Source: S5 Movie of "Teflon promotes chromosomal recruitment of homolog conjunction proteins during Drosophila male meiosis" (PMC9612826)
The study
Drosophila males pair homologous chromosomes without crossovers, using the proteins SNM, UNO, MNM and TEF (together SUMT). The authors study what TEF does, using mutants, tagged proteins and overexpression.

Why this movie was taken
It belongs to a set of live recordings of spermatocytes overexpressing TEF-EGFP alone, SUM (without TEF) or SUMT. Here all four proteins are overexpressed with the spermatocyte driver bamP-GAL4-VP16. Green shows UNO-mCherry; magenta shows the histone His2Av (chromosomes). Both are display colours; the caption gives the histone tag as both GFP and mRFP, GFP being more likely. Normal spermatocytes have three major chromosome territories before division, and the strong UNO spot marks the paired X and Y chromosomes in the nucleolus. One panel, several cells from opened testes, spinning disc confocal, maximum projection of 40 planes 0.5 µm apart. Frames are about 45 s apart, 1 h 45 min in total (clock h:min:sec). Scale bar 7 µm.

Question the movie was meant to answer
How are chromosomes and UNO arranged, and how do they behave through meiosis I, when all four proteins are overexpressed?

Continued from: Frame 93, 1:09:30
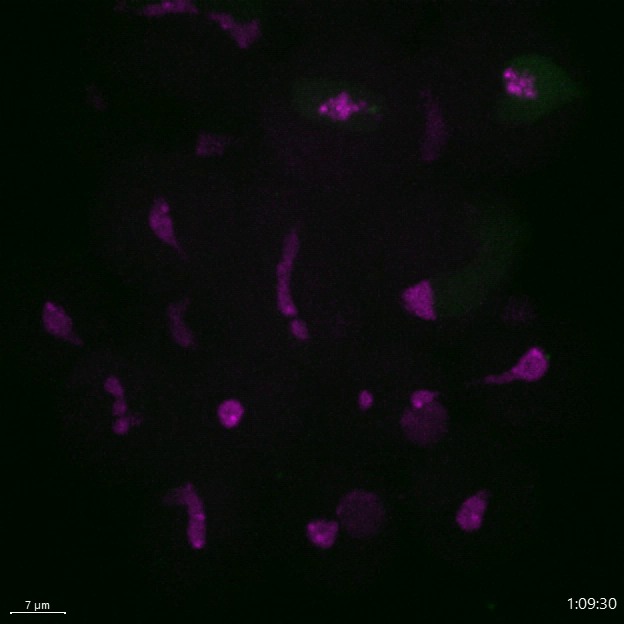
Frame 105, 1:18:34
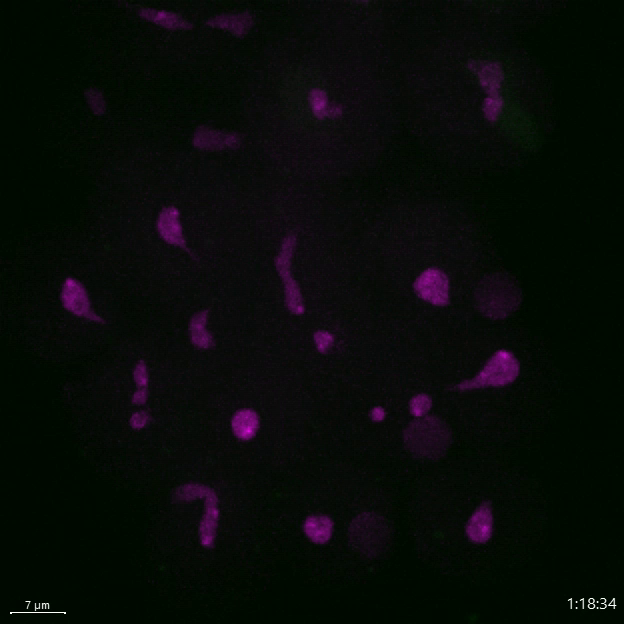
The spermatocytes are leaving meiosis I and rebuilding nuclei, but chromatin separation remains uneven. In the eleventh cell the bumpy chromosome cluster smooths and shortens from about 8 to 4.5 µm, ending as two joined, unequal lobes while its UNO haze nearly disappears. In the tenth, the cluster smooths by about 1:14 and is then drawn into two connected lobes about 8 µm long, with fading haze beside them. Decondensation therefore seems to proceed without clean separation in either, although depth could hide sister masses. The sixth cell, by contrast, now shows two daughter cell bodies separated by a clear gap.

The ninth cell's wedge rounds up. A faint patch near the edge of its UNO haze, but outside it, widens into a pale His2Av sphere about 6 µm across by about 1:12:30. A fainter one comes and goes beside the piece pinched off the central chain. Their repeated appearance after anaphase could mean nucleus-like compartments with little chromatin. But disc widening from a faint cap also fits nuclei drifting into the imaged depth, and the first sphere's position already held a weak patch before its cell's anaphase, so their origin stays open. Tailed masses persist elsewhere, consistent with unresolved bridges.

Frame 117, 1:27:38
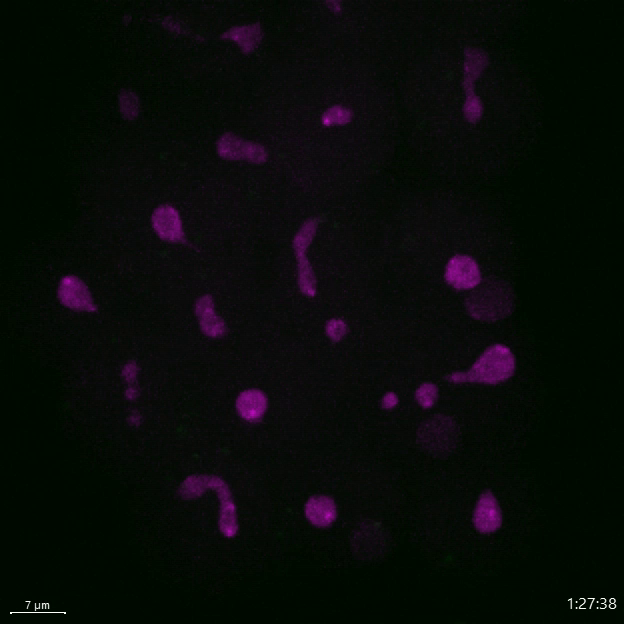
The spermatocytes are in late telophase I or interkinesis: nuclei swell slightly and round up, while misdistributed chromatin stays where anaphase left it. Rounded chromatin masses enlarge by a few tenths of a micrometre and one tail shortens, consistent with nuclear import and decondensation inside re-formed envelopes. The eleventh cell's two lobes merge by about 1:21:30 into one oval mass. By contrast, the tenth cell and the central and lower chains remain dumbbells or bent threads, so persistent bridges are probably being packaged into misshapen nuclei. The tenth and eleventh cells still show one rounded outline each about 20 min after linker loss, by which time the third cell had become two bodies, so their cytokinesis is late or failing unless a furrow is hidden along the viewing axis. The piece pinched off the central chain takes on a ring-like form with a darker centre, plausibly a micronucleus.

The tenth cell's UNO haze vanishes by about 1:21:30 and no UNO foci form on chromatin, fitting degradation of freed linker. A few faint UNO-channel specks lie in the cytoplasm, of unknown nature. Of the pale His2Av spheres, one shrinks and dims by about 1:24 and then partly recovers, which fits drift in depth better than leakage; another dims slightly and parts from the small mass, and one comes to touch its neighbouring nucleus. No cell visibly starts meiosis II.

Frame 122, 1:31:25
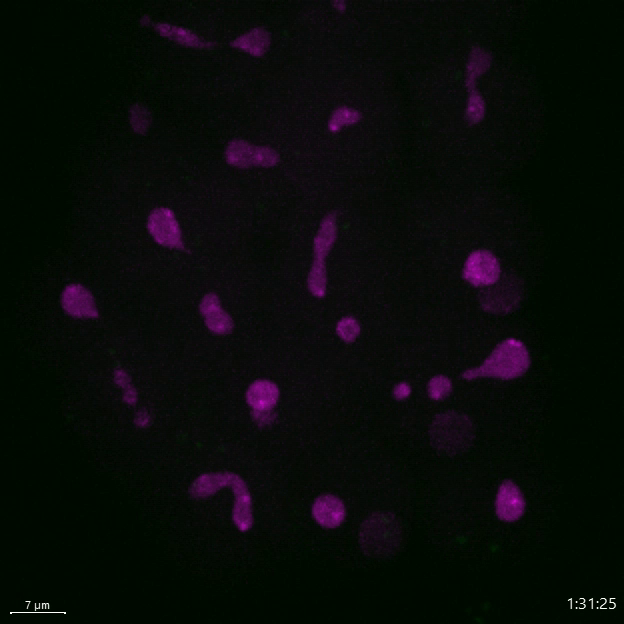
The cells stay in interkinesis, with no chromatin recondensing for meiosis II and no UNO bodies re-forming. The misshapen nuclei relax only slowly: one tailed nucleus shortens its point further and the central dumbbell's waist thickens, but the bent and long-tailed ones persist, so their bridges are probably enclosed within the envelope. The small piece pinched off the central chain keeps its ring form, about 3 µm wide, supporting a micronucleus with chromatin near its rim.

One of the topmost cell's two masses, which had faded from view by 1:27, brightens again into a spindle shape whose tip points at its sister's across about 2 µm, where their chain was drawn apart earlier. A dim mass also emerges beneath a round nucleus, and the lower His2Av sphere brightens again. These gradual, simultaneous gains suggest material drifting into the imaged depth, so drift rather than leakage probably explains that sphere's earlier dimming, and some seemingly missing sister masses may also have been hidden.

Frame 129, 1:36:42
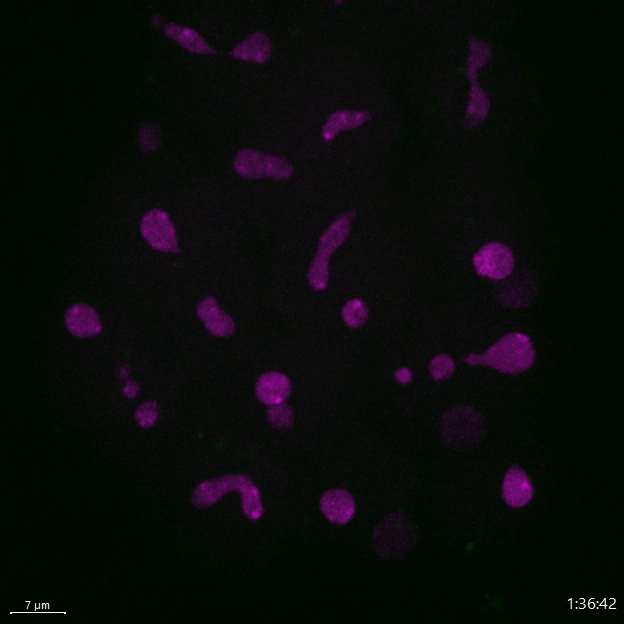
The cells remain in interkinesis, and their re-formed nuclei keep rounding and swelling slightly, presumably through continued import and chromatin decondensation. One pointed nucleus loses its tip gradually and becomes almost spherical, and a bright round nucleus grows from about 4.6 to 5 µm. Small chromatin bodies round up too: the dim mass beneath one round nucleus becomes a separate sphere about 3.3 µm wide, and the lowest piece of a three-piece chromatin row enlarges and brightens. Both are plausibly micronuclei in their own envelopes, although drift into the imaged depth could add to their signal.

The bent, dumbbell and long-tailed nuclei persist, so rounding is slow or prevented where chromatin probably still spans a former bridge. One curved nucleus extends from about 4 to 6 µm, probably because it turns or drifts into view. The small ring-like body now looks more evenly filled with a bright rim focus, which weakens the earlier hollow-centre reading but not its identity as a micronucleus. No UNO foci re-form on chromatin, and no cell begins meiosis II.

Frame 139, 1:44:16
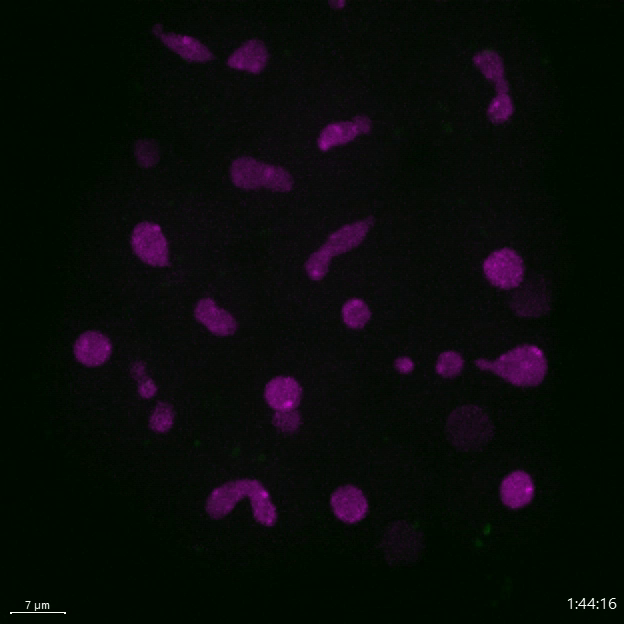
The cells remain in interkinesis as the recording nears its end, with no sign of meiosis II or new UNO foci on chromatin. Faint UNO-channel specks in the cytoplasm have become more numerous since about 1:20; they persist over several frames but could be residual protein aggregates or autofluorescence. The nuclei continue to round up, fitting continued import and relaxation inside re-formed envelopes. One oval nucleus goes from about 3.9 by 5.3 to 4.3 by 4.8 µm, and the leftmost one becomes nearly circular.

Shape recovery is selective. The upper dumbbell shortens from about 11 to 9.5 µm and one lobe becomes rounder, partly perhaps by tilting, but its waist persists, as do the bent nucleus and the long tail. Chromatin still spanning these necks, inside a shared envelope, probably holds them in shape. The small presumed micronuclei stay separate. The former ring-like body is now evenly filled, so its hollow form was not a stable feature.

Excess SUMT thus did not block anaphase onset or visible UNO removal, yet many divisions ended with bridged or unequal chromatin. Some linkage probably outlasted the visible UNO, though entangled DNA could also explain it.

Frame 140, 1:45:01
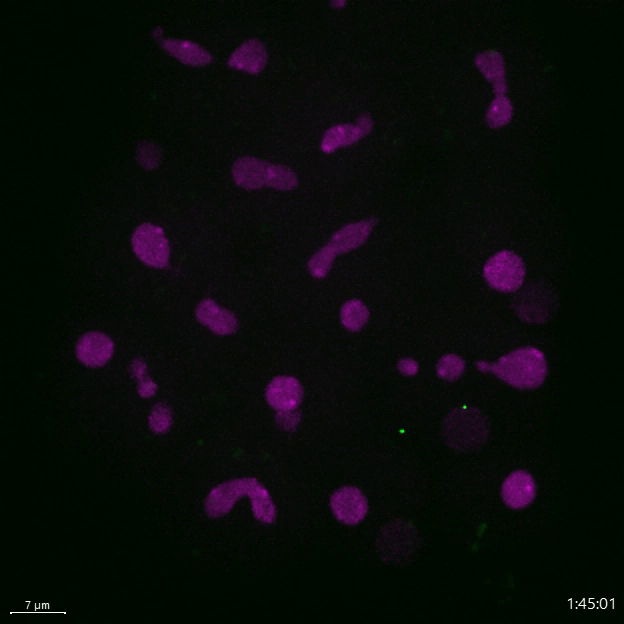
The cells stay in interkinesis and change little over these last 45 s. The dumbbell, bent and long-tailed nuclei keep their necks, and the small presumed micronuclei remain separate. The slight shifts and tilts are no larger than those between earlier frames, so relaxation of these shapes is slow compared with the minutes in which anaphase produced them.

Two pinpoint UNO-channel signals appear away from the chromatin, one at the rim of a pale His2Av sphere. They are far smaller and sharper than any UNO body and are present only in this frame, so they are probably detector noise rather than linker reassembling.

The recording therefore ends with visible UNO bodies gone and the uneven chromatin distribution preserved in the re-formed nuclei. No cell has begun meiosis II, so whether the remaining bridges would later be resolved or broken is unknown.

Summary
In *Drosophila* males, SNM, UNO, MNM and TEF link homologs that lack crossovers. The linker must last until anaphase I, when separase is known from other work to cleave UNO [PMC7529252]. With all four proteins in excess, eleven neighbouring spermatocytes, probably cyst mates, began with intact envelopes, chromatin territories and one dominant UNO body each, plus fainter foci on other chromatin. Between about 3 and 36 min they lost soluble nuclear His2Av one after another, marking envelope breakdown. Chromatin condensed into clumps that, probably pulled by microtubules, usually gathered near the UNO body, which stayed compact. From about 36 to 69 min, 31-37 min after breakdown in each cell, UNO bodies dissolved within a few minutes, often leaving haze in a spindle-shaped region. Chromatin stretched into beaded chains, and many cells ended with bridges, tails or unequal masses. Some cells still cleaved in two, while the last two showed no furrow. After about 1:10, chromatin smoothed and rounded as nuclei re-formed, but several stayed bent or dumbbell-shaped to 1:45. No cell began meiosis II.

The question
The movie answers this largely. Before division, excess SUMT leaves distinct territories, with UNO concentrated in one large body and weak additional foci (0:00:00). In prometaphase, UNO stays compact while chromatin forms separate clumps or clusters around it (0:19:39, 0:43:04). Anaphase onset and visible UNO removal still occur in all eleven cells, but chromatin separates as chains and unequal masses (0:37:46 to 1:09:30), leaving misshapen nuclei and small bodies (1:18:34, 1:45:01). The companion recordings give context, one group of cells each. With TEF-EGFP alone, chromosomes split into two compact groups that become round nuclei. With SUM and no added TEF, similar chains and bridges form, so excess SUM is enough for the separation defect. In that recording the UNO bodies are smaller (about 1.7 against 2.3 µm) and nearly all nuclei lack the weak extra foci, so added TEF probably brings linker to further sites, likely autosomal. What remains unclear is the cause of bridging, residual linkage or entanglement, and which chromosomes are involved. Pale, 6 µm His2Av spheres near some cells are also unexplained; their behaviour fits nuclei drifting through the imaged depth at least as well as chromatin-free compartments. Projection and limited depth can hide chromosomes.

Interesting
1. Freed UNO fills a sharply bounded, spindle-shaped region, not the whole cell (0:47:36, 0:52:53). The spindle envelope may hold it in. Confidence is high for the confinement, moderate for the cause. An envelope marker, or photobleaching half of the haze, would test this.

2. In several cells chromatin loosens while most of the UNO body remains, and in one both begin within the same 45 s (0:52:53). Separase may attack all linker at once, with small autosomal pools used up first. The overlap is fairly sure, the order and cause are not. Faster imaging with autosome and X-Y tags, a separase sensor and separase-resistant UNO would test it.

3. UNO loss follows envelope breakdown by 31-37 min although bivalent gathering varies, and one cell's clumps were still well apart at 0:43:04. The SUM recording gives about 32-34 min, and anaphase with TEF-EGFP alone starts after about 28-30 min, so excess linker delays anaphase by a few minutes at most. The spindle checkpoint may tolerate abnormal linkage, or all attachments may be satisfied by then. Confidence is moderate for the timing, low for the mechanism. Imaging kinetochores, microtubules and Mad2, with matched controls and checkpoint mutants, would distinguish these.

